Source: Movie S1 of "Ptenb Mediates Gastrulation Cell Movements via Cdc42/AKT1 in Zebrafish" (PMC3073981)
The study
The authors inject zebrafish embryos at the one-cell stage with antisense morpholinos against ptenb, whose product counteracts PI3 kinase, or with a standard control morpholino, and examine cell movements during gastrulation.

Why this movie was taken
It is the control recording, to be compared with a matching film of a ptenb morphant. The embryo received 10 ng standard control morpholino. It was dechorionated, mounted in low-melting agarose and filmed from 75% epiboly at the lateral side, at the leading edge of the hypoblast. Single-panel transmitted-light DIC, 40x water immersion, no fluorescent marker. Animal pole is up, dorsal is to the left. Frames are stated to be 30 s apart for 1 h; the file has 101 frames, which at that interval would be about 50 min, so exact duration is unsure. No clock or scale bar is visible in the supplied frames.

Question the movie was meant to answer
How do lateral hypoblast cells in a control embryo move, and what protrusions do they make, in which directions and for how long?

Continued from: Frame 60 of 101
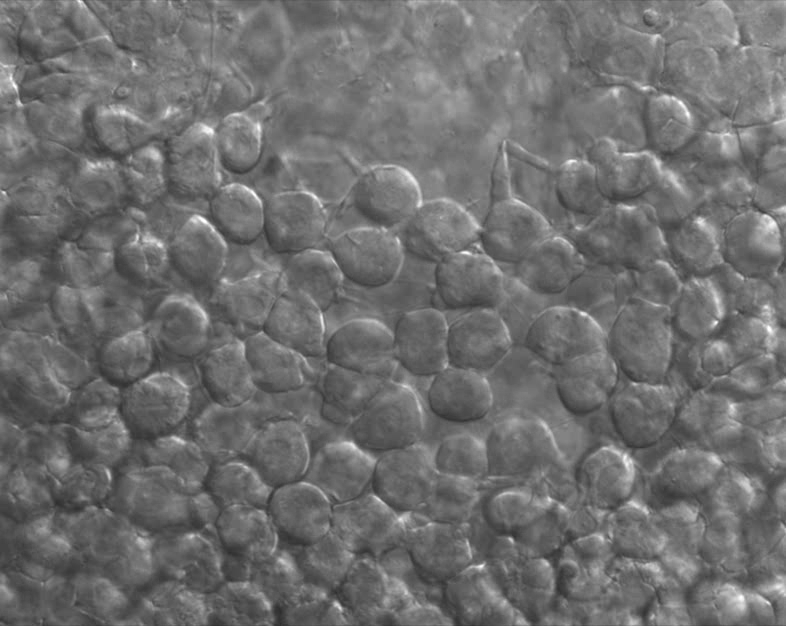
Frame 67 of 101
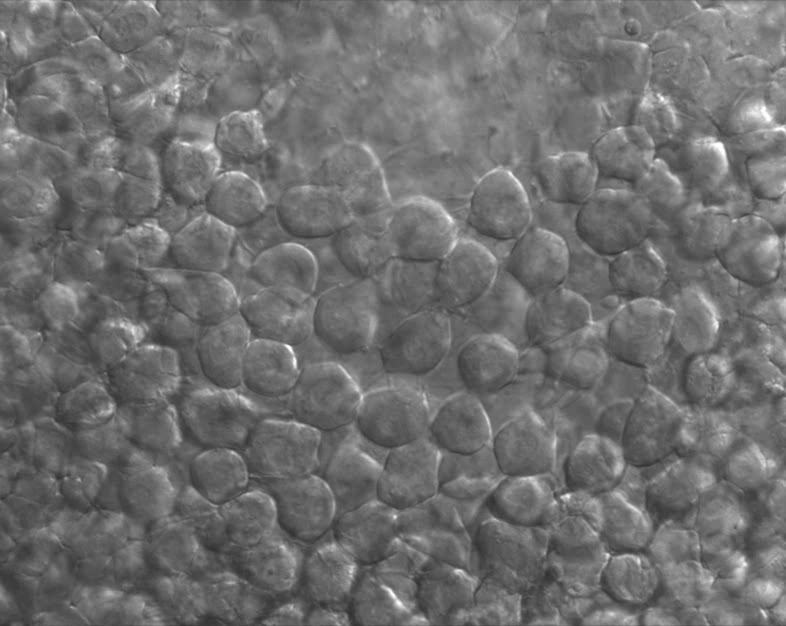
The hypoblast front resumes dorsal-animal travel, and this time a long protrusion is followed by body movement. Over about 3.5 min at the stated interval, the front cell's animalward extension straightens as its bent strand to the ventral cell becomes less distinct, perhaps released from tension. It then breaks up into short fine processes and is gone by the end. The body tapers animalward and gains nearly half a diameter, consistent with anchorage and contraction before retraction. Its dorsal neighbours also move dorsally by a third to half a diameter, one sliding across another at a different depth. The dorsal front cell instead probes animalward for about 3 min, then rounds with little displacement.

Farther back, a ventral cell sends a tapering process dorsally to a neighbour for about 2 min, barely moving itself while that neighbour slips vegetally. Nearby, a cell stretches animalward along a strand as contact with the cell ahead narrows, probably a retained adhesion under load. Protrusion thus serves both travel and tethering.

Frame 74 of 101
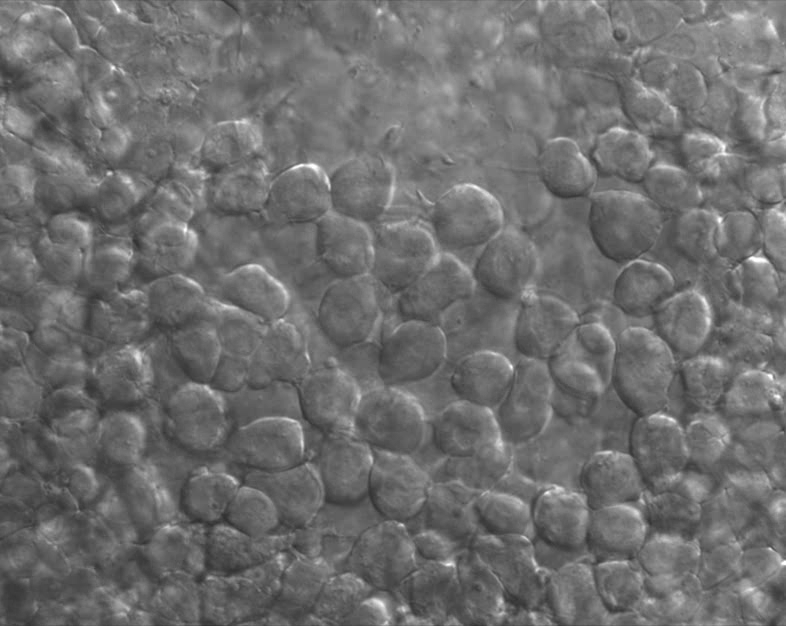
The hypoblast steers travel through protrusions pointing in different directions, so the bodies following them diverge. Over about 3.5 min at the stated interval, the front cell that had probed animalward redirects: fine processes spread dorsally from it within about 2 min and persist across the gap to its neighbours, while its body gains about half a diameter dorsally. Farther back, a ventral cell draws out a narrow animalward neck for at least 1.5 min, then shortens it and moves about three-quarters of a diameter that way. Anchorage at the tip followed by contraction probably explains this.

On the dorsal side, a cell retracts its long dorsal process as its body follows, and the one beside it tapers and moves dorsally by over half a diameter. Convergence thus resumes, leaving wider spaces behind the front.

Not every pull helps: a ventral cell tapers vegetally to a neighbour, then slips toward it by about half a diameter, and the dorsal-most front cell again stretches animalward and rounds without advance.

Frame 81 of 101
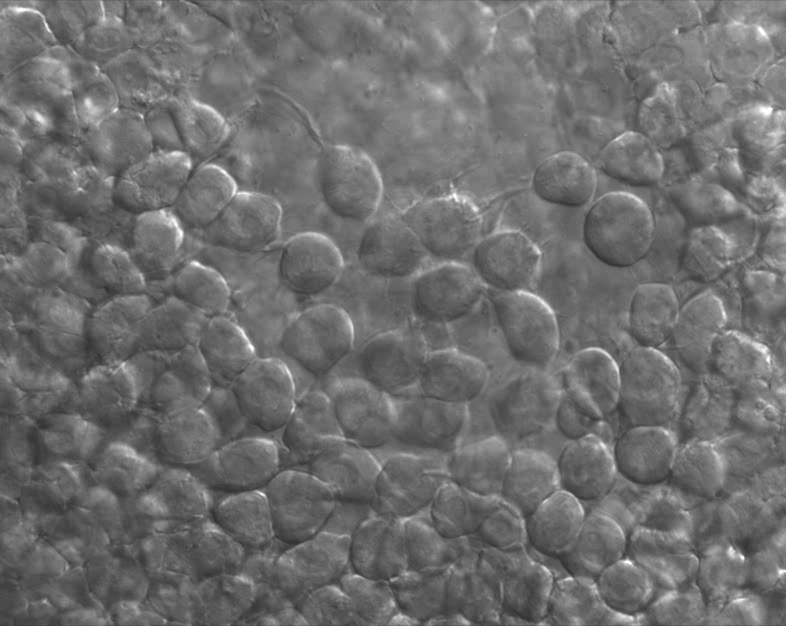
Dorsal travel strengthens in the hypoblast, now with strong coupling between protrusion and movement in one front cell but not its neighbour. Over about 3.5 min at the stated interval, one front cell draws out a long dorsal-vegetal process that is visible for about 1 min. Its body stretches after it and gains about a diameter, joining dorsal neighbours and leaving its row mate. Tip anchorage and actomyosin contraction probably drive this step.

The former row mate sends two fine processes animalward that become one long dorsal-animal arc, lasting about 2.5 min and ending close to a process near the dorsal cells. Yet its body moves only about a fifth of a diameter, so length does not predict pull; the tip may be exploring or weakly attached.

Several dorsal and middle cells move dorsally by half a diameter or more, while the packed layer beyond the front, probably epiblast, shifts only about a tenth of a diameter dorsally and slightly vegetally. Shared drift therefore explains a small part of these steps. A large ventral cell hardly shifts and becomes smoothly round, possibly entering mitosis. The front gains little ground animalward in the field, though somewhat more relative to that layer. One front cell grows short animalward spikes, and a ventral neighbour extends a process dorsally toward it, still without notable travel.

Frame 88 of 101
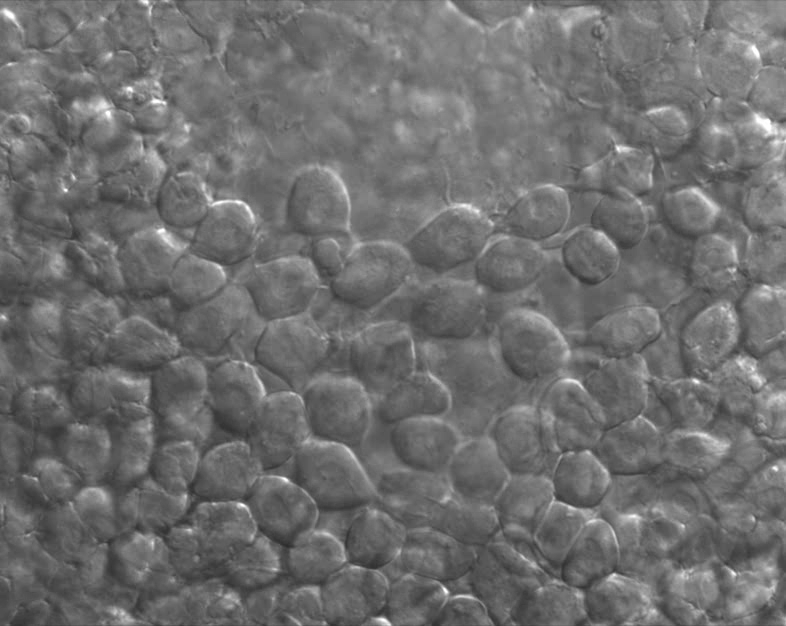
The large round ventral cell that previously hardly moved divides: about two-thirds through these roughly 3.5 min (at the stated interval), it lengthens into an oval for one frame, then two smaller cells replace it, blebbing, still touching and arranged obliquely. That sequence makes cell division more likely than a focus change. As with the earlier division, mitotic rounding with reduced protrusion and adhesion would explain its stillness.

At the front, the long dorsal-animal arc shortens to a stub and is gone within about 2.5 min. Its cell moves dorsally by about half a diameter but slightly vegetally, so the arc did not pull it animalward, and the body ends dome-shaped. The ventral cell's dorsal process shortens as its body moves about 0.4 diameter dorsally and 0.6 vegetally, nearly meeting its spiky neighbour. Its dorsal component fits traction; the vegetal one is larger than the general slide, so it may also be pulled by contacts.

On the dorsal side, processes bridge the gap between cells, which then pack together, probably by adhesion and contraction. Convergence continues, but the packed layer beyond the front shifts about a fifth of a diameter vegetally and slightly dorsally, as many hypoblast cells do, so part of this movement is shared.

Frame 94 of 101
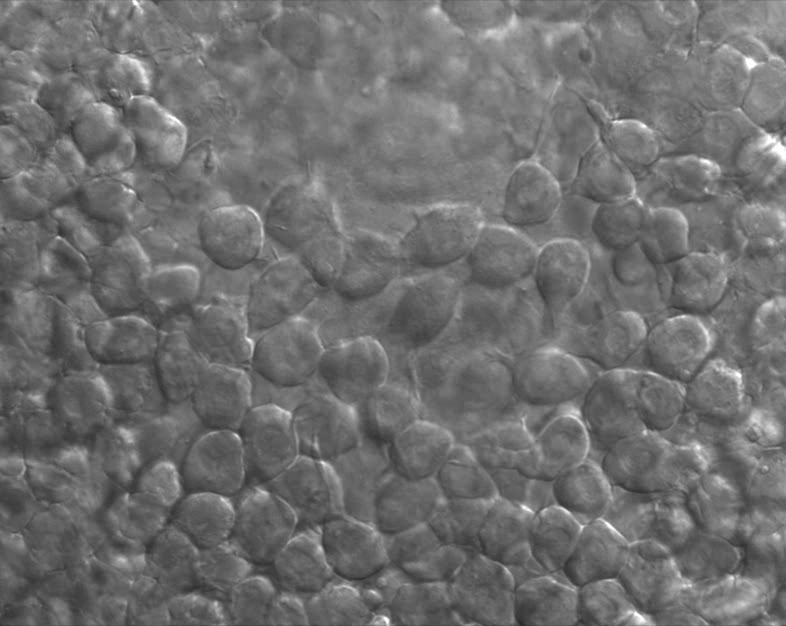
The ventral part of the front makes strong animalward protrusions again, with limited travel so far. Over about 3 min at the stated interval, one front cell raises a spike that lengthens for at least 2 min while its body rises about a third of a diameter. On its ventral side, an equally long process grows from two touching cells, one tapering into its base, without clear advance; which cell owns it is unclear. The two tips end close together, perhaps gripping a shared substrate or each other.

One of two obliquely paired cells, probably the recent daughters, separates and moves dorsally by about half a diameter against a neighbour, then draws out a vegetal tail. Adhesion and protrusion seem to recover quickly after mitosis. Nearby, a cell's dorsal process, briefly a broad neck, retracts with little net movement.

The largest move is on the dorsal side, and protrusion leads it. A cell extends a broad animalward process within one frame, then stays linked along that side to the cells ahead, narrows toward them as it parts from its row mate, and packs against them, having advanced animalward by over one diameter. Grip on the cells ahead followed by contraction would explain the sequence. Animalward migration thus persists beside convergence.

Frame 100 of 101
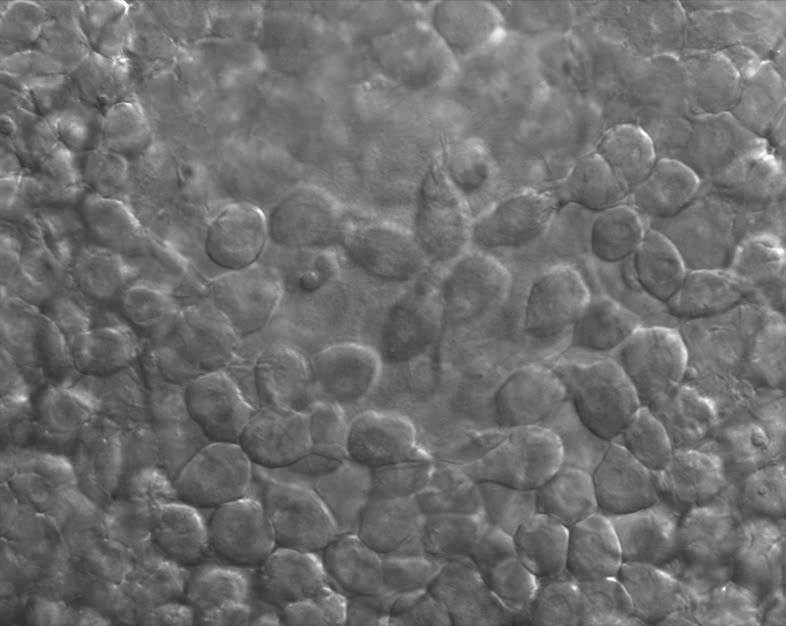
The hypoblast front lets go of its paired animalward processes and rebuilds polarity elsewhere. The long spike fades and is gone within about 1 min at the stated interval, leaving brief ragged points on the cell; the neighbouring process crumples against the cells at its base over about 1.5-2 min. Neither gives animalward gain, so any grip between their tips was weak. The spike's owner instead tapers toward its ventral neighbours while its body shifts dorsally and vegetally by a third to half a diameter, probably a tether under load. A middle front cell puts out an animalward process, then elongates behind it and advances nearly half a diameter.

Farther back, a ventral cell stretches a long process dorsally and follows by about half a diameter, fitting traction. The probable daughter cell absorbs its vegetal tail but slips that way, farther than the general vegetal slide, so the tail may have pulled. Near the dorsal front, one cell is replaced by a small, lobed, dense body, possibly dying or leaving focus.

The control baseline is therefore short-lived, variably productive protrusions, with intermittent dorsal bias.

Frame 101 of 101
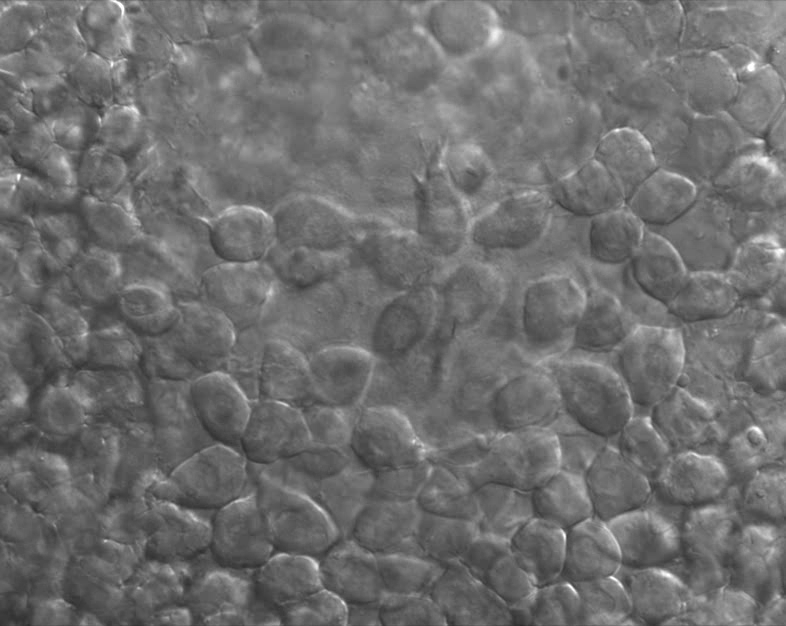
The hypoblast front keeps remodelling protrusions and contacts, with little net travel in this single step (about 30 s at the stated interval). The middle front cell that recently advanced now splits its animalward tip into several short spikes, probably as actin-based extension branches at its leading edge. Its ventral neighbour withdraws its taper and rounds, so the suspected tether has probably weakened. Beyond it, the ventral front cells flatten against one another, and one closes the space to the cells ahead, consistent with adhesion and cortical tension.

At the dorsal front, a smooth, round cell becomes angular and shows a fine dorsal-animal process, while a cell farther back tapers dorsally. Neither shows clear travel yet. The nearby lobed body now looks broader and less dense, weakening the earlier suggestion of cell death and favouring a focus change or blebbing.

The recording thus ends with protrusion still cycling asynchronously; DIC leaves Ptenb's contribution to that turnover untested.

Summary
Lateral hypoblast cells behave as a loose, migrating mesendoderm: each extends, contacts neighbours, shortens or rounds, and often starts again in another direction. Actin assembly, adhesion and cortical contraction probably drive this cycle, but DIC shows only its mechanical outcome. Times assume 30 s per frame.

Front cells first retracted animalward extensions (0-2 min), then a linked row moved dorsally (about 5-7 min), rounded, and partly slipped back by 12 min while other cells took up the dorsal movement. A cell behind the front divided near 15.5 min. An animalward stalk with modest travel lasted until about 23 min; dorsal pulling followed, then slowed by 30 min. Dorsal steps strengthened at 36-40 min, one about a cell diameter. A second division came near 42.5 min, and an animalward step exceeding one diameter by 46 min. Protrusions were still turning over at 50 min.

Over the film the hypoblast shifted roughly two cell diameters dorsally, in asynchronous steps. The front hardly advanced in the field, slipping nearly one diameter vegetally, but the packed layer beyond it, probably epiblast in epiboly, slid nearly three diameters vegetally. Relative to that layer the front therefore moved about two diameters animalward. The layer also drifted dorsally, mostly after 20 min, so much of the later dorsal shift is shared and the hypoblast's own convergence is smaller.

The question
The movie answers partly. Control cells move individually or in brief groups, mostly in steps of a quarter to half a diameter, with a dorsal bias but frequent vegetal or ventral slips (frames 10-25, 74-88), some of them shared with the surrounding layer. They make blunt knobs, bleb-like bulges, fine processes, broad thin extensions and long stalks. These point mainly animalward, dorsally or between the two at the front, but cells behind it also send processes nearly a diameter long vegetally and ventrally (frames 16-18, 27-31), with further tails and tapers later (frames 55-57, 94-100). Long processes typically lasted 1-4 min (frames 8-17, 40-47, 76-86), some only one to two frames. In actin-labelled mesoderm, a 2 min loss was reported as a 25% reduction, implying about 8 min (PMC11871229), so DIC may miss part of each lifetime. Focus changes, untracked cells and the uncertain interval also limit lifetimes and net paths. This control alone leaves Ptenb's role untested.

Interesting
Dividing cells may pause migration. Two large, round, nearly still cells each split within about one frame into two smaller, blebbing cells (frames 31-32, 85-86), and a probable daughter moved within about 3-4 min (frame 94). Mitosis may briefly suppress protrusion. Division is very likely, the pause moderately so; labelled histones plus membrane tracking would test both.

Protrusion length does not predict travel. A long arc accompanied little movement (frames 76-81) and a forked protrusion none (frames 34-39), whereas a broad process that met the cells ahead preceded an advance of over a diameter (frames 89-94). Grip at the tip may matter more than length, and blebs differ: more blebbing made prechordal plate migration less directional (PMC2994655). I am fairly confident of the mismatch, less of the cause; imaging actin, E-cadherin and membrane would separate these, although thin processes could be out of focus.

Contacts may pull cells backward. Some cells tapered toward neighbours, then slipped that way (frames 74, 100), suggesting adhesive tethers that make convergence uneven. This is tentative, because the vegetal slide of the tissue adds to such slips; cutting strands by laser and measuring recoil, or lowering E-cadherin mosaically, would test it.

